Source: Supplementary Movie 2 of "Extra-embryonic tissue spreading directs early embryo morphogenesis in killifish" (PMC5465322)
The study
The authors use live confocal imaging, genetic manipulation and physical modelling in Austrolebias nigripinnis embryos to ask how the embryonic deep cell layer (DCL; relatively small, sparse cells) spreads during epiboly, and whether it interacts with the enveloping cell layer (EVL), the large, flat, polygonal extra-embryonic epithelial cells lying above it.

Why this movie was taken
To look at DCL cells when one EVL cell is disturbed. The single EVL cell in the centre overexpresses dominant-negative E-cadherin, a form of the adhesion protein lacking its two outermost extracellular domains; the EVL around it is wild type. The embryo expresses GAP43-EGFP, which labels the membranes of both layers. Single panel, animal pole view. Each frame is a confocal z-stack maximum projection, so both layers are overlaid; the look-up table is inverted, so darker means more signal. One image every 5 min, played at 25 min per second; no clock is printed. Scale bar 30 µm.

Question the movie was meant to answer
What happens over time to the manipulated EVL cell, and do the shape and position of nearby DCL cells change or stay the same?

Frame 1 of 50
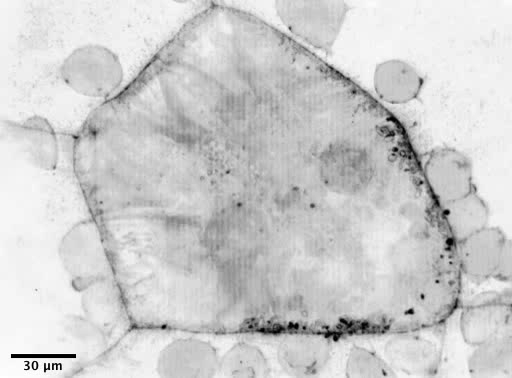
A single, very large enveloping-layer (EVL) cell is still built into its epithelial sheet, roughly 180 µm across, with a continuous outline and neighbouring borders joining it at its corners. In teleosts the EVL is a tight, tension-bearing epithelium that spreads over the yolk during epiboly. Beneath it, between EVL and yolk, lie the deep cells (DCL), here about 25–30 µm wide, which need E-cadherin adhesion to gain grip on surrounding surfaces. This EVL cell carries an E-cadherin without its outermost domains, which should weaken adhesive binding, so the experiment asks whether disturbing one EVL cell is passed on to the deep cells near it.

At the start, the cell is polygonal and its fairly straight edges suggest junctions that still hold tension. Inside two stretches of its border, GAP43-EGFP marks crowded vesicles, some ring-shaped; these are probably internalised membrane, perhaps from heightened junctional turnover. Streaks reaching in from the opposite edge may be surface folds. The large rounded body inside could be its nucleus or a deep cell below.

Deep cells line the outside of this border, mostly rounded, some touching each other and a few with small protrusions. Few are distinguishable beneath the cell itself, although its strong signal could hide them in projection.

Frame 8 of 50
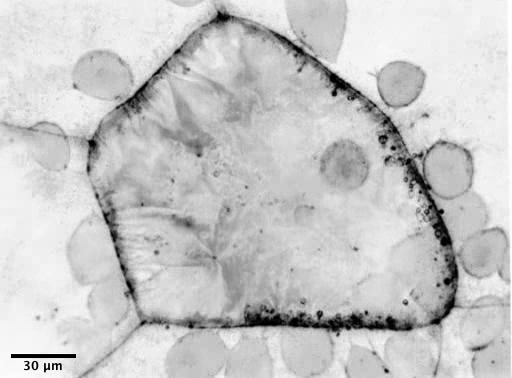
Over about 35 minutes the manipulated EVL cell begins to shrink while staying attached to its sheet: its width falls from roughly 180 to 172 µm, and its opposite corner moves inward too. The neighbouring borders follow these corners, so the altered cadherin has not detached the cell. It is probably contracting and pulling on its neighbours, though weaker resistance from them could also contribute.

GAP43-EGFP gradually strengthens around nearly the whole rim and vesicles crowd more densely there, probably because surplus surface is gathered and internalised as area is lost. A new set of creases converges on one point inside the cell, consistent with a slackening or unevenly pulled surface. The rounded body holds its place and is more likely the nucleus.

Deep cells beside the most displaced edge shift inward with it, while those opposite barely move, so this is not simple drift. They stay mostly rounded. Faint outlines in one corner suggest that some also lie underneath.

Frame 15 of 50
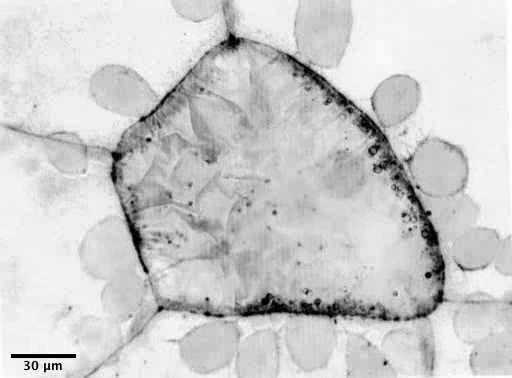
The manipulated EVL cell is now contracting faster and from every side. Its width falls from about 170 to 153 µm and its height shrinks similarly, so roughly a fifth of its projected area is lost in 35 minutes. Opposite edges approach each other, which rules out drift. Its corners stay attached and draw the neighbouring borders inward, so the altered cadherin has not broken the sheet; the wild-type neighbours probably stretch to cover the space.

The surface buckles into a mesh of folds across one half, as expected if membrane is lost more slowly than area. Rim vesicles remain crowded, fitting continued internalisation, though GAP43-EGFP cannot show their origin.

Deep cells follow the retreating border on all sides. Two that were rounded become teardrop-shaped, tapering toward it, as if tethered there and pulled, although active crawling could look similar. The deep-cell outlines beneath one corner fade, possibly only through lost contrast, as the presumed nucleus fades too.

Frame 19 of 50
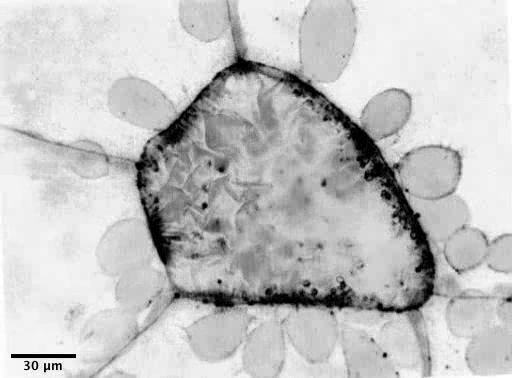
The manipulated EVL cell is contracting faster, losing about another fifth of its projected area in only 20 minutes: its width falls from roughly 153 to 138 µm and its height from about 130 to 117 µm. All its edges close in, though unequally, while its corners still pull the neighbouring borders inward.

Individual creases persist but move closer together, so the existing folded surface is being compressed. GAP43-EGFP now forms a dense band around almost the entire rim, and radial streaks thicken on the side that had few vesicles. Membrane is probably piling up there as pleats and vesicles. A contractile actomyosin belt could drive this, but neither actin nor myosin is labelled.

Deep cells keep following the border. More of them now lengthen or taper toward it, including formerly rounder cells on the opposite flank. This strengthens the case that EVL contraction is transmitted to them, probably through local attachment, although crowding or active migration could contribute.

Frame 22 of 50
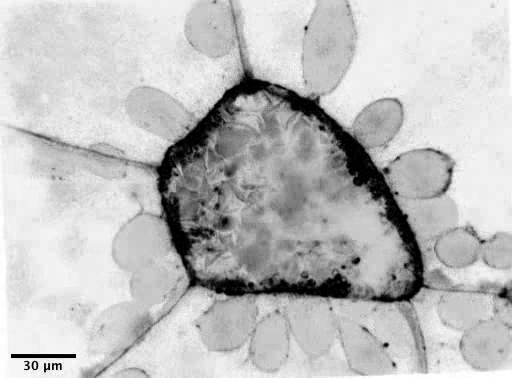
The manipulated EVL cell is still accelerating its contraction: its width falls from about 138 to 123 µm and its height from 116 to 102 µm, again about a fifth of its projected area, now in 15 minutes. Its attached corners load the surrounding sheet. Several neighbouring borders become thinner and straighter as they are drawn in, suggesting that wild-type junctions are pulled taut.

GAP43-EGFP has merged into a thick, continuous rim where vesicles can no longer be told apart, while the remaining surface folds crowd more tightly. Membrane is therefore probably packing against the junctions faster than the cell can clear it.

Deep cells advance with the border from all sides, and those farther out move less, as expected if the pull weakens with distance. One large deep cell now tapers to a tip at the rim, but others below the cell become blunter or shorter. Their displacement is thus more consistent than their stretching; contact with the EVL probably carries them, though crawling remains possible.

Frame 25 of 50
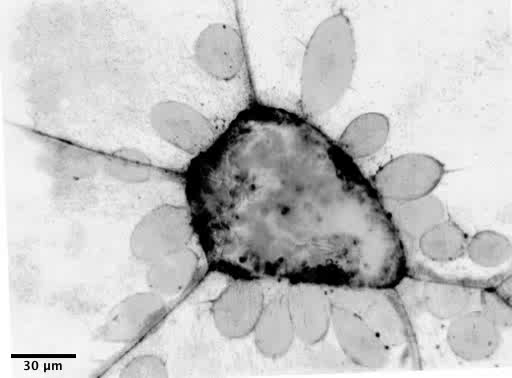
The manipulated EVL cell is collapsing faster than before, losing nearly a third of its projected area in 15 minutes as its width falls from about 123 to 102 µm and its height from 102 to 85 µm. The sharp surface folds blur and largely disappear, while GAP43-EGFP thickens along one side and becomes patchier elsewhere. The folded membrane is probably being packed into the rim, and the cell probably thickens as it narrows, although loss of focus could also soften the folds. Its corners remain attached. Not every wild-type border looks taut, since some now broaden into ribbons near the corners, perhaps as tilted or folded junctions.

Deep cells keep pace, converging radially around the rim. Several narrow into petal shapes, and one gains a pointed outer end with a thin trailing thread, resembling a retraction fibre. That suggests resistance behind it as it advances, whether pulled or crawling. A rounded deep cell not touching the rim also moves inward, so wild-type EVL may help carry the displacement.

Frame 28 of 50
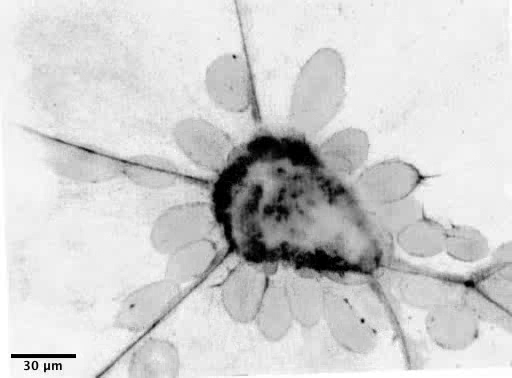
The manipulated EVL cell is now closing down toward its final collapse, losing roughly 40% of its projected area in 15 minutes as its width falls from about 102 to 78 µm and its height from 85 to 65 µm. One end rounds up, and GAP43-EGFP gathers there into a thick arc while clumps coalesce in the interior, so membrane is probably being heaped over a thickening cell body. The dense rim no longer clearly meets the tip of one neighbouring border. Attachment at that corner is therefore less certain than noted before: the cell body may be withdrawing from its junctions or rising or sinking out of plane, which a projection cannot resolve.

Smooth-edged lobes appear within about 5 minutes just outside the rim, along one flank and at a corner. That is fast for arriving deep cells, so they are probably the EVL cell's own surface starting to bulge.

Deep cells keep converging, moving least where the border retreats least. A nearby EVL vertex and the deep cells around it shift inward together by about 10 µm, strengthening the idea that wild-type EVL relays the pull. Shape changes remain mixed: one long deep cell shortens and blunts, while another keeps its trailing thread.

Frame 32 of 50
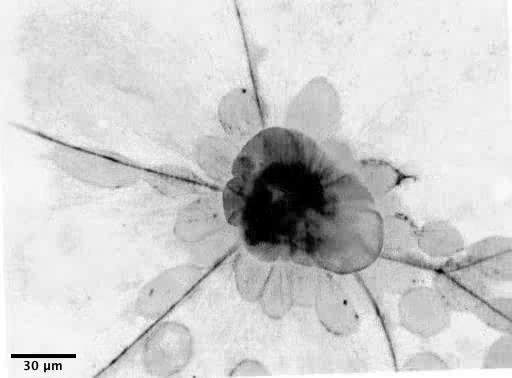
The manipulated EVL cell now constricts its rim inside the outline of its own body: the dense GAP43-EGFP ring, about 78 µm wide 20 minutes ago, closes almost completely into a mass about 40 µm across. Smooth-edged lobes swell out around it, first at two ends and then on most sides, so the whole cell still spans about 75 µm. A purse-string closure is probably squeezing cytoplasm outward, and the streaks fanning from the mass may be membrane pleats. The lobes could be pressure-driven blebs or cell body bulging above or below the junctions. In the zebrafish EVL, cells driven to extrude by vSrc constrict a ring at their junctions that parts the cell into apical and basal pieces (PMC6224566); a similar constriction is possible here, but depth is unresolved.

Deep cells keep converging, some by 10–15 µm, and the nearby EVL vertex also advances about 15 µm. Wild-type EVL therefore still transmits the pull, although the lobes hide the corner attachments.

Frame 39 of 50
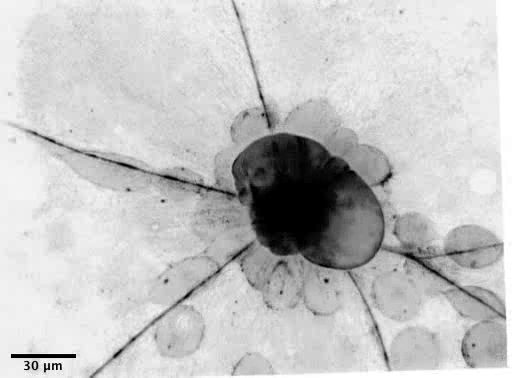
The manipulated EVL cell has finished closing its rim and now reorganises its body. The last gap in the GAP43-EGFP ring fills within about 5 minutes, leaving a dense mass about 40 µm across. The whole cell then shrinks only slightly over 35 minutes, from about 75 to 71 µm wide. Its smaller lobes shrink or merge into two large ones separated by a cleft. Blebs in other cells usually retract within minutes, so these lasting, smooth lobes are more likely cytoplasm squeezed out by the constriction. The EVL borders still aim at the mass, so the junctions probably persist beneath them. Extrusion remains possible, but no separation is visible.

The wild-type EVL keeps being drawn in more slowly: the nearby vertex advances about 15 µm, having taken 20 minutes for a similar distance before. Deep cells advance 10–15 µm, including rounded ones away from the rim. Near the rim several become shorter and blunter, and one draws in its trailing tip, suggesting crowding or easing tension. A deep cell lying along a wild-type border does the opposite, lengthening parallel to it from about 43 to 49 µm, so deep-cell shape depends on where the cell sits in the stretched sheet.

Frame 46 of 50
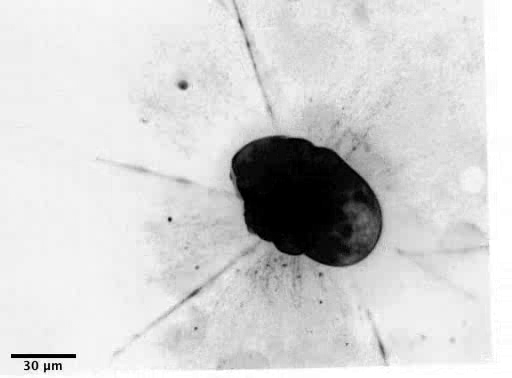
The manipulated EVL cell has stopped contracting and settles as a compact body: over 35 minutes its projected width stays at about 70 µm. GAP43-EGFP intensifies through both lobes, most clearly in the first 20 minutes, leaving only mottled pale areas in the larger one. The packed membrane may be spreading out of the central mass, although a change in depth would also make the lobes look denser.

The wild-type EVL nearly catches up: the nearby vertex closes on the lobe by only about 4 µm, then holds for the last 15 minutes, so pulling and resistance may be nearing balance. Radial rows of GAP43-EGFP puncta converge on the mass, perhaps along stretched or pleated EVL surface. Neighbouring borders still point inward, but separation remains unresolved.

A rounded deep cell beside that vertex also advances about 4 µm before fading. Deep cells and EVL borders then fade together, probably as they leave the imaged depth, so this is not evidence that deep cells died or left.

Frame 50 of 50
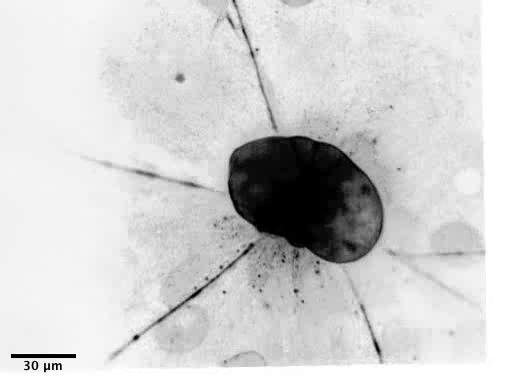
The manipulated EVL cell keeps its compact form, with its body about 70 µm wide over the last 20 minutes and only its surface still relaxing. Small scalloped lobes on one flank smooth into a rounded contour, as expected once cortical tension outlasts active constriction. GAP43-EGFP thins at both ends, so the strengthening noted earlier may have been partly a depth effect.

The wild-type sheet, however, is not at rest. After its brief pause it is drawn in again on two sides: GAP43-EGFP beads on one border move about 5 µm toward the body, and the nearby vertex creeps in by another 2–4 µm. A third border stays still to within about 1 µm. All keep aiming at the body like spokes, with no visible recoil, so the neighbours remain under load, either still joined to the collapsed cell or already closing together over or below it.

Deep cells reappear near these borders as pale, mostly rounded discs, supporting the view that they had only left focus. One on the advancing side moves inward about 3 µm, while one beside the still border barely moves. Deep cells thus follow the local EVL even now that the manipulated cell has stopped narrowing, which fits carriage by the sheet, although crawling or crowding could contribute.

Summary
The EVL is a continuous epithelium, and one contracting member can load its neighbours and the deep cells touching them. Over 245 min, the dominant-negative E-cadherin cell collapsed from about 180 to 70 µm wide. It shrank slowly at first (about 8 µm in 35 min) and then faster, reaching about 1.6 µm/min by 120-135 min. GAP43-EGFP membrane buckled into folds, then packed into vesicles and a thick rim. That rim closed by about 160 min, while lasting lobes swelled around it, probably cytoplasm squeezed out by a purse-string closure. From about 190 to 245 min the cell stayed compact.

Wild-type EVL borders were drawn inward and ended as straight spokes around the body, so the sheet did not visibly tear or recoil. Deep cells converged from all sides during contraction and slowed greatly after it. Sheet and deep cells nearly paused at about 210-225 min, then on some sides crept in another 2-5 µm after the cell had stopped narrowing. Neither actomyosin nor depth is visible, so the contractile machinery and final attachment remain inferred.

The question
The manipulated EVL cell contracts and collapses (frames 1, 19, 25 and 39). Nearby deep cells do not stay the same. They move inward from all sides, and many change from rounded to teardrop or petal-shaped, tapering toward the border in frames 19 and 25. The shape change is less uniform: some later shorten and blunt, some lengthen along wild-type borders, and most still visible in frame 50 are rounded discs.

The movie answers what happens clearly for the EVL cell and deep-cell position, and partly for shape, since many deep cells fade late. It supports mechanical coupling, but cannot separate tethered pulling from crawling or show that the mutant cadherin caused the collapse. It has no control cell. In the paper's Supplementary Movie 7, an EVL cell contracting during failed cytokinesis loses about a quarter of its area and then recovers it, so contraction alone is not peculiar to the manipulated cell; the lasting collapse is the contrast.

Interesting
First, the border speeds up as the cell shrinks (frames 1-28). Area loss rises from about 55 to 150 µm²/min by frames 15-19, then stays near 140-210. The early rise could mean myosin builds up or neighbours yield; the later speeding may be largely geometric, the same area being lost across a shorter rim. I am confident of the rates, not the cause. Live myosin imaging and laser cuts of the rim and neighbouring borders at successive times would separate these.

Second, surplus membrane passes from folds and vesicles into a dense rim, and lobes that swell as the rim closes persist for over an hour (frames 19-50). Clearance may lag behind area loss, or the cell may be starting extrusion: zebrafish EVL cells expressing vSrc extrude by constricting a junctional ring that splits them into apical and basal parts (PMC6224566). I am fairly sure of the packing, but not of extrusion. Endocytic tracers, blocked endocytosis and side-view z-stacks with a junction marker would test this.

Third, two deep cells on one wild-type EVL border lengthen parallel to it, one from about 33 to 49 µm between frames 27 and 39, while the spacing of two beads on that border grows only about a fifth. Deep cells might adhere preferentially to EVL junctions and spread along them, rather than simply being deformed with a stretched border. In Supplementary Movies 5, 7 and 8, deep cells also lie along EVL borders, so the association is not created by the collapse. I am fairly confident of the association and tentative about its cause. Tracking deep cells near many undisturbed borders, with E-cadherin labelled or removed, would test it.

